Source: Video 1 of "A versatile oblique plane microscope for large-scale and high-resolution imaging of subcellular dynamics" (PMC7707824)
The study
The authors build a single-objective light-sheet (oblique plane) microscope with a glass-tipped tertiary objective, measure its performance on beads and cells, and try it on a range of living and fixed samples.

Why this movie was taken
It is one of the first tests on a living biological specimen. Untreated human osteosarcoma U2OS cells express EGFP-Sec61b, a marker of the endoplasmic reticulum (ER), from the AAVS1 locus. There is one fluorescence channel, shown with a colour table for intensity: dark blue and purple are dim, red to yellow and white are bright. Cells differ in brightness. The microscope records volumes; the related figure was deconvolved, but the caption does not say how the volume is projected here. There is a single panel whose magnification changes: the printed scale bar is 10 µm in the first frame and 2 µm in the last. The caption gives 0.84 s between time points; the printed clock runs from 0 to 39.84 s.

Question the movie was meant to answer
What can be seen of the form of the ER, and of its behaviour over time, at this resolution and speed?

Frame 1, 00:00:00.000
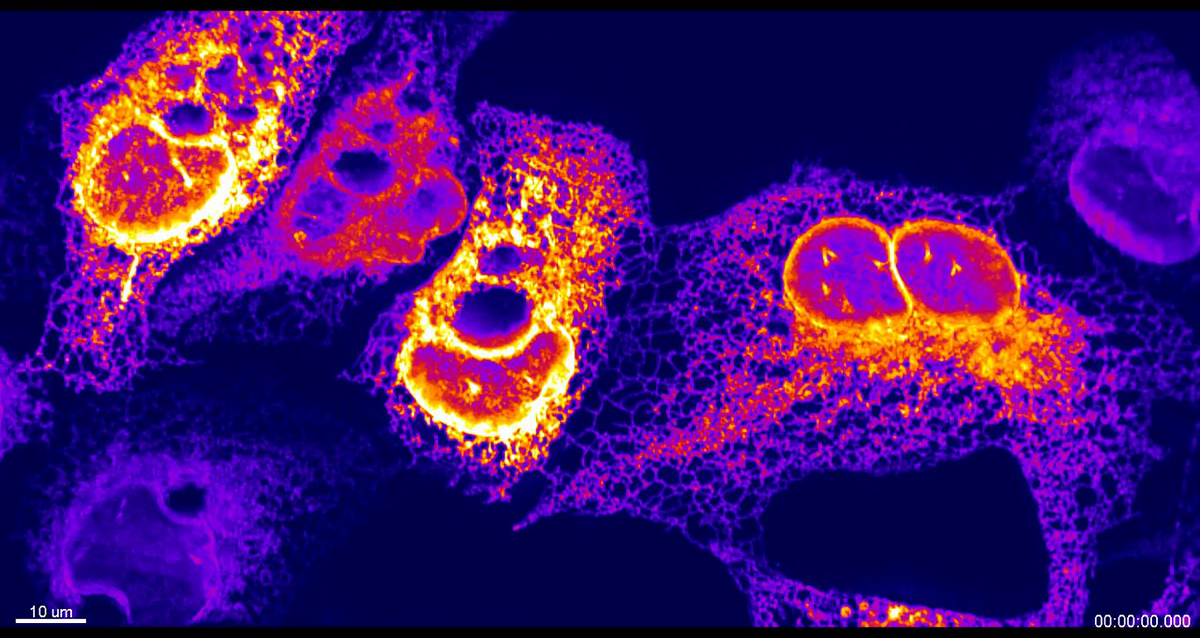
These U2OS cells each carry one continuous ER membrane system: the nuclear envelope, the dense sheets and packed tubules around it, and a peripheral web of tubules joined at three-way junctions. EGFP-Sec61β, a tail-anchored subunit of the protein-translocation channel, marks this membrane throughout. From other work, reticulons and REEPs curve the tubules, atlastins fuse them, and motors or growing microtubule tips pull new ones out, so the web rearranges within seconds. Volumes every 0.84 s should be able to catch that; a single frame cannot show movement.

The untreated cells have an intact, well-spread ER. Sec61β outlines the nuclei, is densest just beside them, where membrane is most crowded, and thins into open polygons where the cytoplasm flattens, clearest in the cell with two abutting nuclear profiles. That cell is either binucleate or has one deeply cleft nucleus. Bright spots and short lines within nuclear outlines are probably envelope folds or invaginations; membrane above or below could contribute if this is a projection. Several cells hold rounded, ER-free compartments, and one presses the neighbouring nucleus into a crescent. They are probably large vacuoles, though this marker cannot identify them. Brightness differences between cells probably reflect reporter level, cell thickness or both, rather than ER activity.

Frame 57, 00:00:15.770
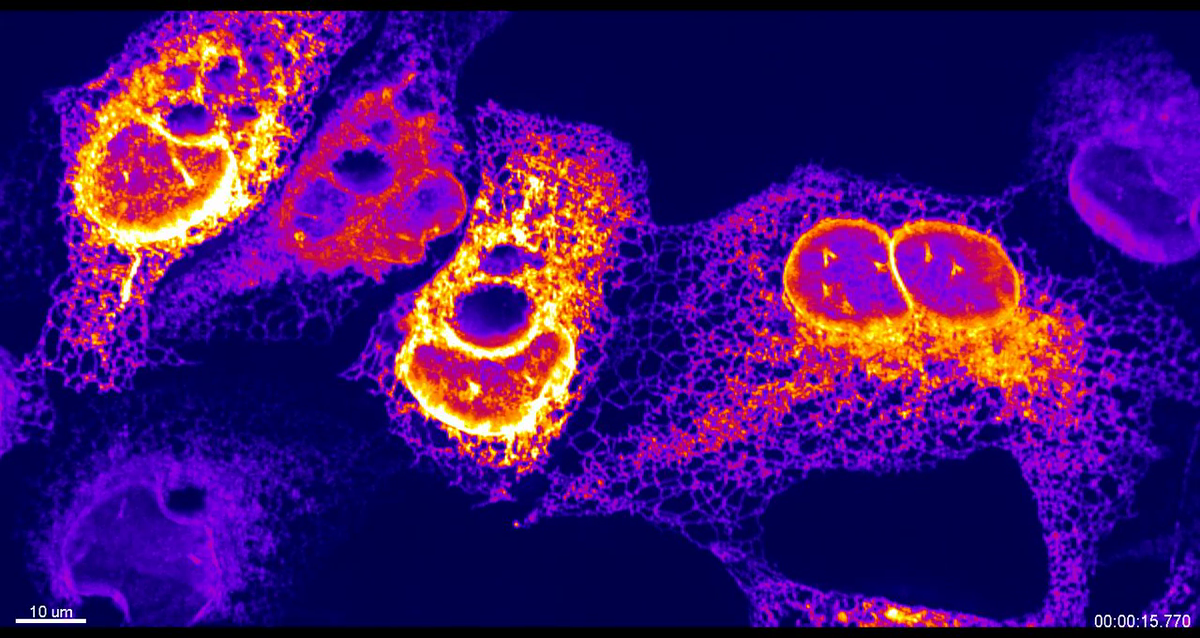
The ER is remodelling its peripheral tubules while the cell's larger architecture holds still. In the thin cytoplasm between the vacuolated bright cell and the binucleate or cleft one, polygons change shape as tubules shift and junctions move, yet the web stays connected and about as dense. That suggests tubule gain and loss roughly balance. Motor pulling, membrane tension and atlastin fusion probably drive this, but individual fusions or ring closures cannot be traced here, and some movement may be passive jostling by organelles. In that cell's tapering tip, the membrane thins and leaves a bright spot at the end, perhaps a tubule retracting or leaving the imaged depth.

The nuclear envelope barely changes, as expected of membrane anchored to lamina and chromatin. Bright marks within the nuclear outlines keep their places while peripheral tubules rearrange, strengthening the case for envelope folds over loose overlying ER. Most large ER-free compartments also persist, consistent with vacuoles rather than transient gaps.

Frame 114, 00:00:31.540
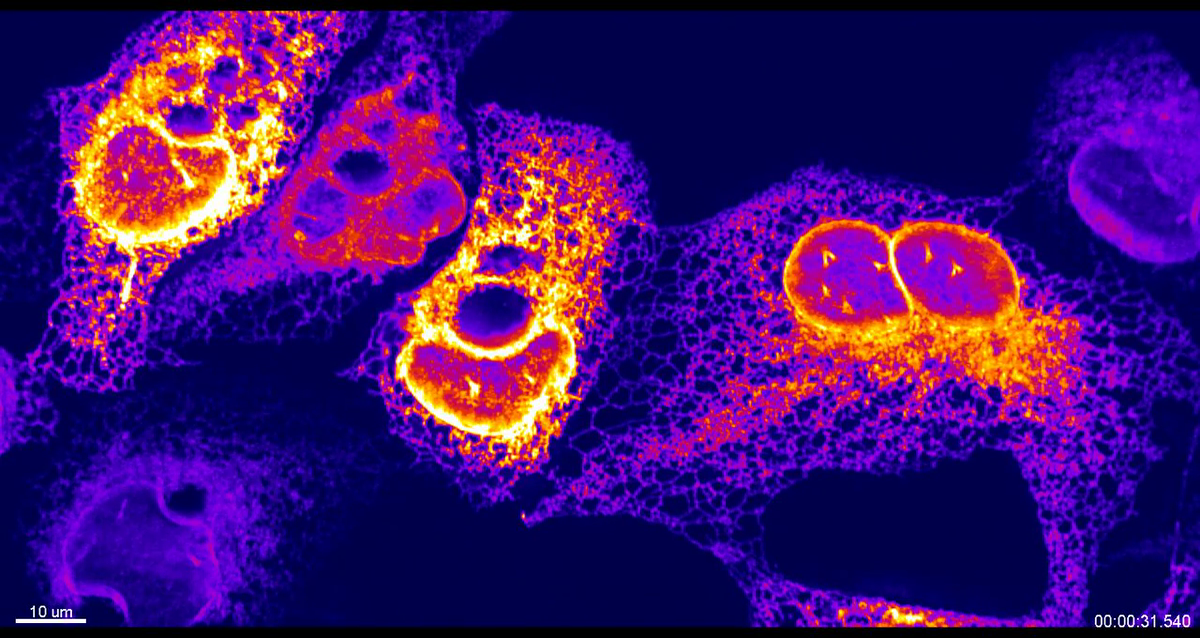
The ER keeps turning over its fine structure, and the movement extends into the dense membrane beside the paired nuclei. There the bright patches and small gaps rearrange, and a dark gap below the nuclei opens at about 27 s and stays for several seconds, while the patch keeps its position and extent. A rigid, continuous sheet would not readily do this. A tightly packed tubular matrix or perforated sheets could, as super-resolution work in other cells has found, but the gaps could also be organelles pushing through, and overlapping layers may hide the true structure.

In the thin periphery, polygons continue to change shape without the web breaking up, so the balance of tubule gain and loss holds for half a minute. At the tapering tip, the bright spot moves back by about 0.8 µm and merges with the web by about 18 s, then creeps inward another 0.6 µm or so by 31.5 s. That favours retraction over loss from the imaged depth, with one quick step followed by slow creep.

The Y-shaped and wedge-shaped marks inside the nuclei keep their shapes, as lamina-supported folds should.

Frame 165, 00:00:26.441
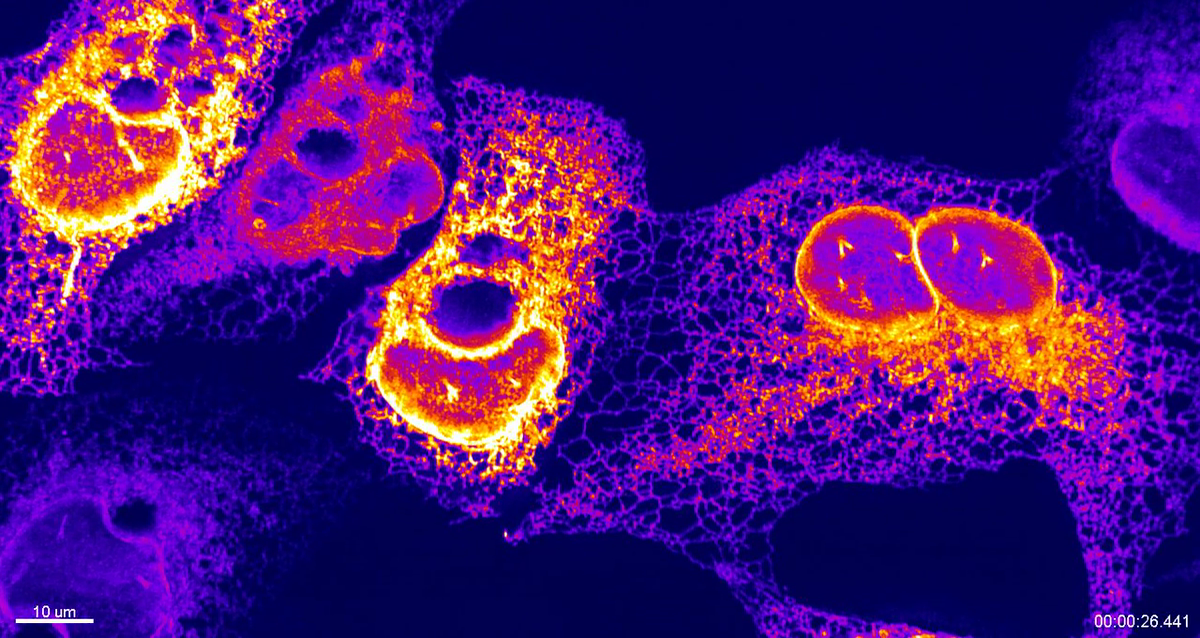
The ER reaches about 40 s with its web still intact, and the movie then returns to an earlier moment at slightly higher magnification. The clock reads 26 s here, so differences from the last note show what came before it, and the apparent enlargement or shift of cells is not growth or migration.

Up to 40 s the peripheral polygons keep adjusting while the cells keep a similar tubule density, extending the balance of gain and loss. In the bright cell with several vacuoles, the line entering the nucleus and the thick, roughly 5 µm strand below it both persist as nearby small tubules shift. The first fits a stable envelope fold; the second is probably bundled tubules or a sheet seen edge-on, perhaps held along cytoskeleton, which is unlabelled.

The tapering tip creeps inward by only about half a micrometre between 31.5 and 40 s. At 26 s its bright spot already joins the web, so the quick part of the retraction is over by then and what follows is slow.

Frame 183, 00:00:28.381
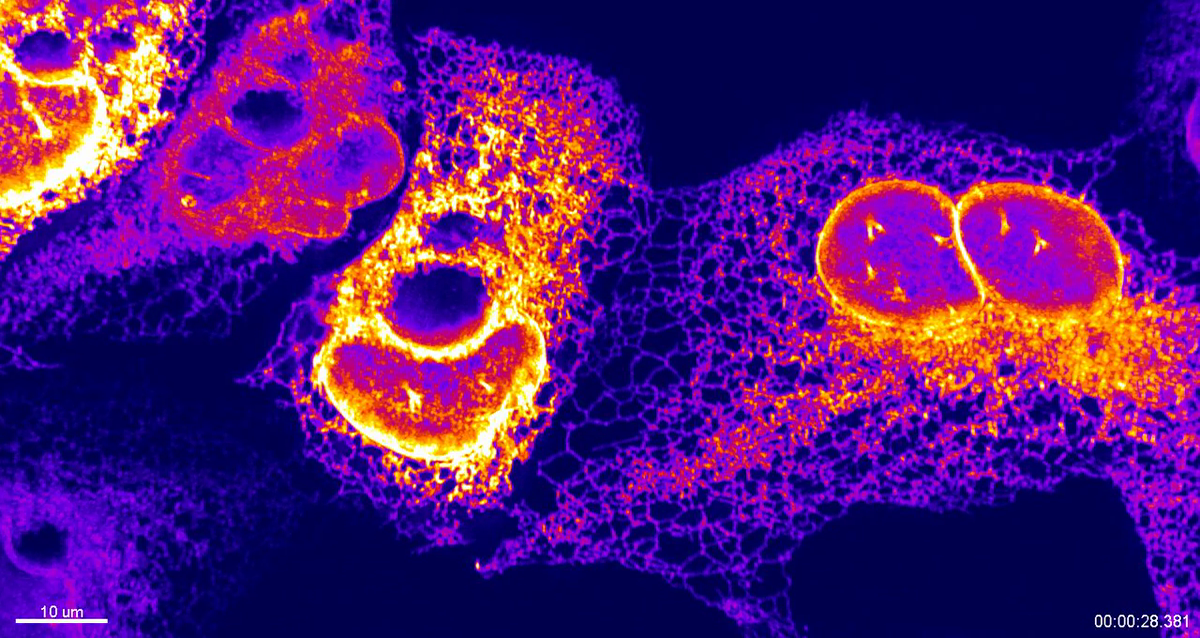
The ER keeps most of its peripheral web recognisable over these two seconds, which helps set the pace of remodelling: individual polygons outlast this interval, although many changed across the earlier gaps of about 15 s. The volumes sample this stretch only two or three times, so faster junction jitter would be missed, and the apparent growth of the cells is the continuing zoom.

Even the sparsest tubules hold their pattern. Below the dimmer vacuolated cell, a loose fringe keeps its branched junctions and apparent free ends, while the crescent-nucleus cell keeps the tubules that converge on its pointed corner. Attachment to microtubules or to membrane contact sites probably steadies them, though neither is labelled. Some apparent ends may simply continue outside the imaged depth.

The bright spot stays at the extremity of the neighbouring cell's tapering tip, with no clear inward movement. Any retraction there is therefore slow or intermittent rather than a steady, rapid withdrawal.

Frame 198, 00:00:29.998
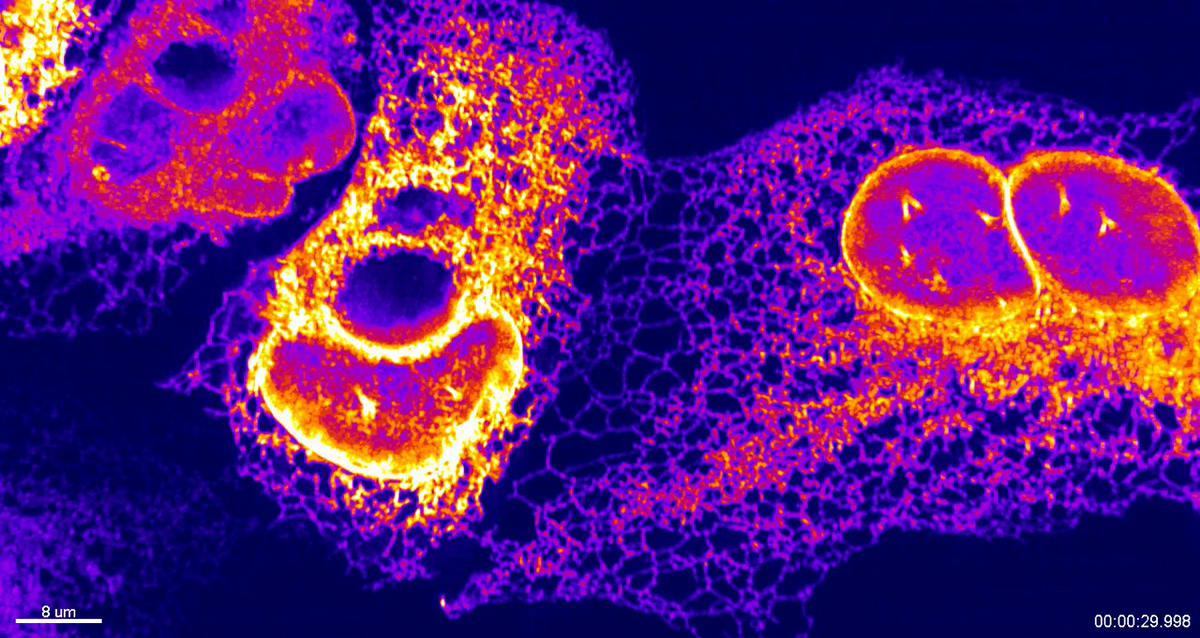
Most of the ER holds its pattern over these 1.6 s, about two volumes, but one new tubule grows in the binucleate or cleft cell's thin margin. It rises from the lower edge of the widest polygon close to its right-hand wall, a stub of about 1.2 µm at the start that lengthens to about 2 µm in one step. That pace, roughly 1 µm/s, matches ER tubules growing in COS7 cells, 1.09 ± 0.75 µm/s (PMC11494354), so a motor or microtubule tip is probably pulling it, though neither is labelled. The horizontal tubule above it meanwhile seems to lose its hold at that wall.

In the pointed corner of the crescent-nucleus cell, the same few tubules keep their triangular frame and meet at the same bright node. The node may hold a tiny membrane sheet or several overlapping tubules, which this view cannot separate.

The large compartment stays tightly seated in the crescent nucleus's concavity with no visible change in either, as expected if it is a stable load on a lamina-stiffened nucleus. In the dimmer cell, some rounded areas carry a haze and internal marks like those of the nuclei, so part of what I called vacuoles may be nuclear lobes. The tapering tip's bright spot again shows no clear retraction.

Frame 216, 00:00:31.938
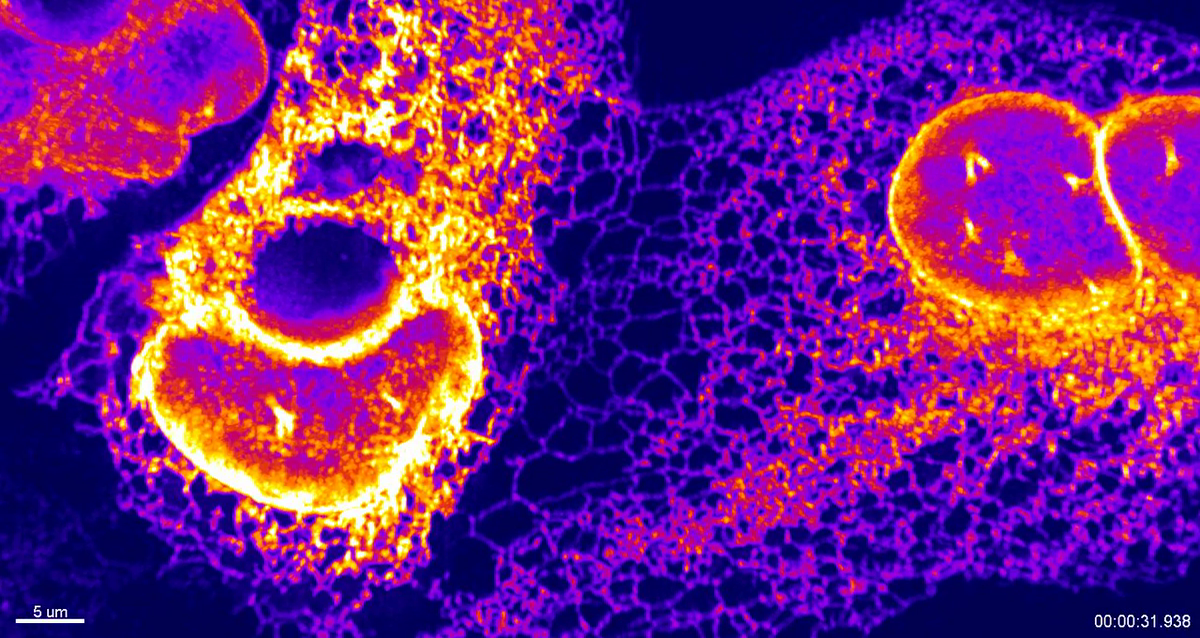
The ER completes a new link in the neighbour's thin margin while most larger polygons keep their outlines. The tubule that had been growing up the widest polygon reaches its upper corner by about 30.7 s, spanning nearly 3 µm and lying alongside the older wall. Below it, the base of the left arm of the V-shaped tubules slides sideways by 31.5 s, probably because membrane tension pulls junctions toward shorter paths. Gain and junction sliding can thus occur within two or three volumes, although most junctions do not move visibly.

The closer view separates two kinds of ER boundary. The crescent nucleus has a smooth, nearly continuous Sec61β rim, as expected of an envelope, whereas much of the roughly 10 µm compartment in its concavity is edged by scalloped, reticular ER. The compartment also lacks the bright folds seen in the nuclei. This strengthens the case for a vacuole or other non-ER body with ER packed around it, rather than another nuclear lobe. Its smooth side lies against the nucleus, where envelope and squeezed ER probably merge; the graded signal there could be its wall sloping through depth.

The neighbour's tapering tip leaves view, so its possible retraction cannot be followed further.

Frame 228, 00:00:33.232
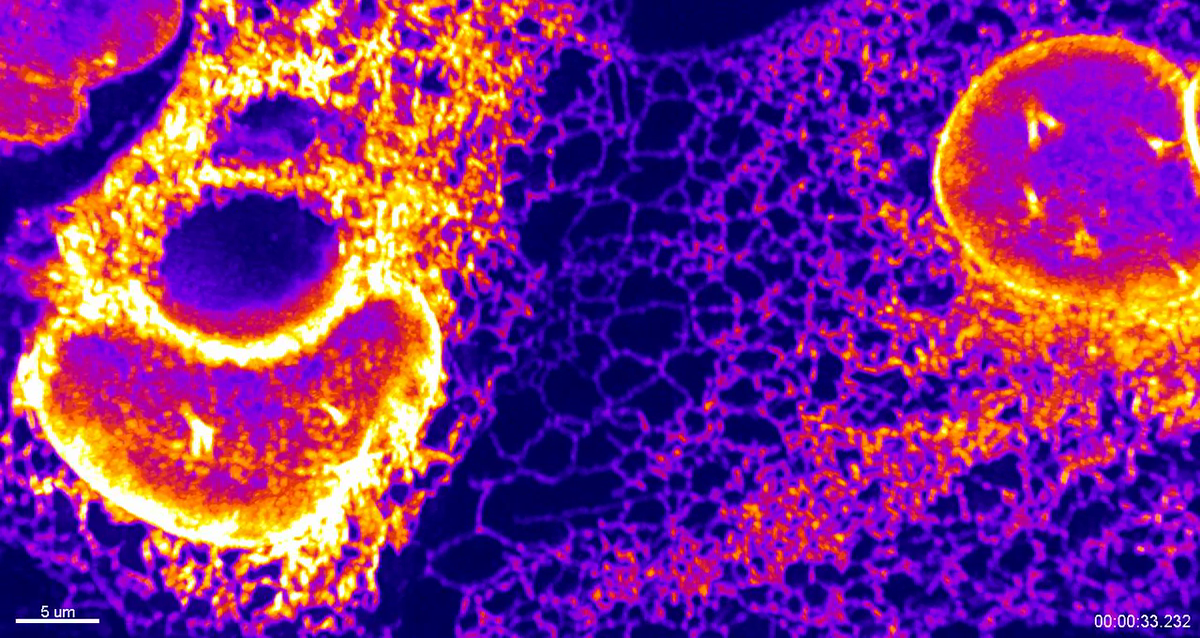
The ER breaks one link in the neighbour's sparse margin while its larger polygons keep their main junctions. In the long gap nearest the bright cell's edge, a thin tubule runs almost to the far wall at 31.5 s. By 32.4 s it has let go and ends in a downward hook, and by 33.2 s it points straight, with its tip roughly 2 µm short of the wall. The sudden release suggests that its attachment failed or never fully fused, although an end tilting out of the imaged depth could look similar. The tip has scarcely drawn back since, so release and retraction are separate steps.

The closer view shows how one cell grades its tubule network. Next to the bright cell, polygons span roughly 3–9 µm, while toward the nucleus and along the dense oblique band the mesh tightens to about 1 µm. More junctions per area would tighten it, but thicker cytoplasm could also stack several layers that a projection merges. The band probably follows thicker cytoplasm or microtubules, which are unlabelled.

The intranuclear folds keep their shapes.

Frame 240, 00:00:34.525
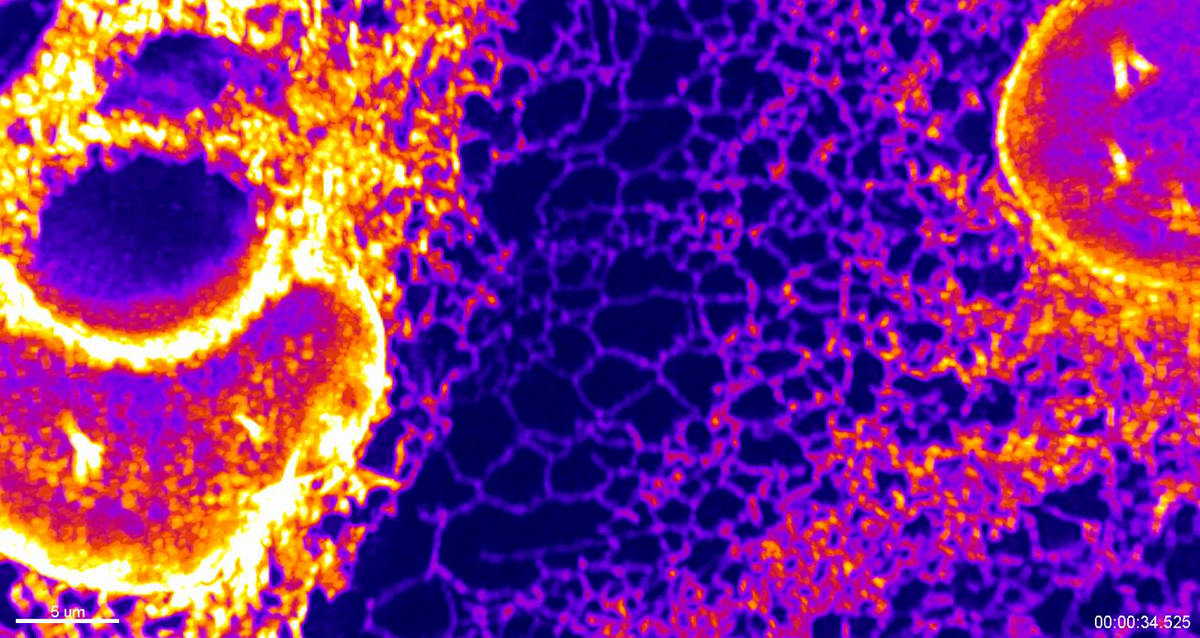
The ER beside the crescent nucleus holds its main strands over this single volume step, so this dense membrane is not remodelling faster than the rest. On the nucleus's outer flank, a bright, pointed Sec61β strand of about 2 µm reaches from the dense perinuclear ER to the thin web. It is already present at 33.2 s and keeps its place and length at 34.0 s; the closer view makes it more conspicuous. Its inner part straightens slightly and lines up with strands over the nucleus. The strand is probably a tubule bundle or a sheet seen edge-on, perhaps held taut between perinuclear membrane and peripheral web.

In the neighbour, polygons keep their junctions. The tubule that let go in the long gap keeps its tip within about 0.2 µm, so it is neither growing nor retracting rapidly; it may be paused, anchored or continuing out of the imaged depth. The compartment in the nuclear concavity keeps its scalloped ER margin and smooth nuclear side.

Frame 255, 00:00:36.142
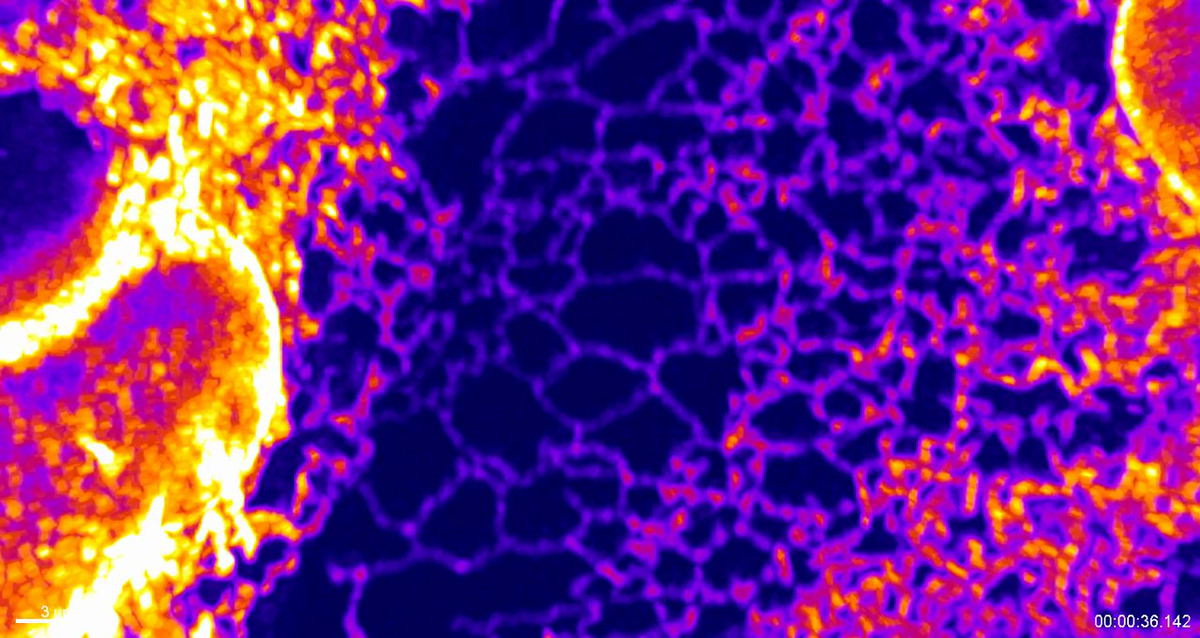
The ER near the crescent nucleus shifts in detail while a loosened tubule in the neighbour's long gap draws back. That tubule, free-ended since about 32.4 s, loses roughly 1.5 µm between 34.0 and 35.7 s, most of it in the last step, at a pace near 1 µm/s. Retraction after release is what membrane tension would produce once no fusion holds the tip; in COS7 cells, ER tubules that fail to fuse also retract (PMC11494354). Its line and brightness hold as it shortens, which makes a tilt through depth less likely.

Beside the crescent nucleus, the strand reaching the thin web keeps its place but bends into an arc by 35.7 s, and the straight strands inward of it give way to short, branched prongs. A tubule bundle or sheet edge bending or tilting would look like this. A passing organelle or motor pull may have supplied the force; neither is labelled.

The adjoining envelope keeps its smooth curve, and the short intranuclear fold persists, so the movement appears confined to the ER outside the nucleus.

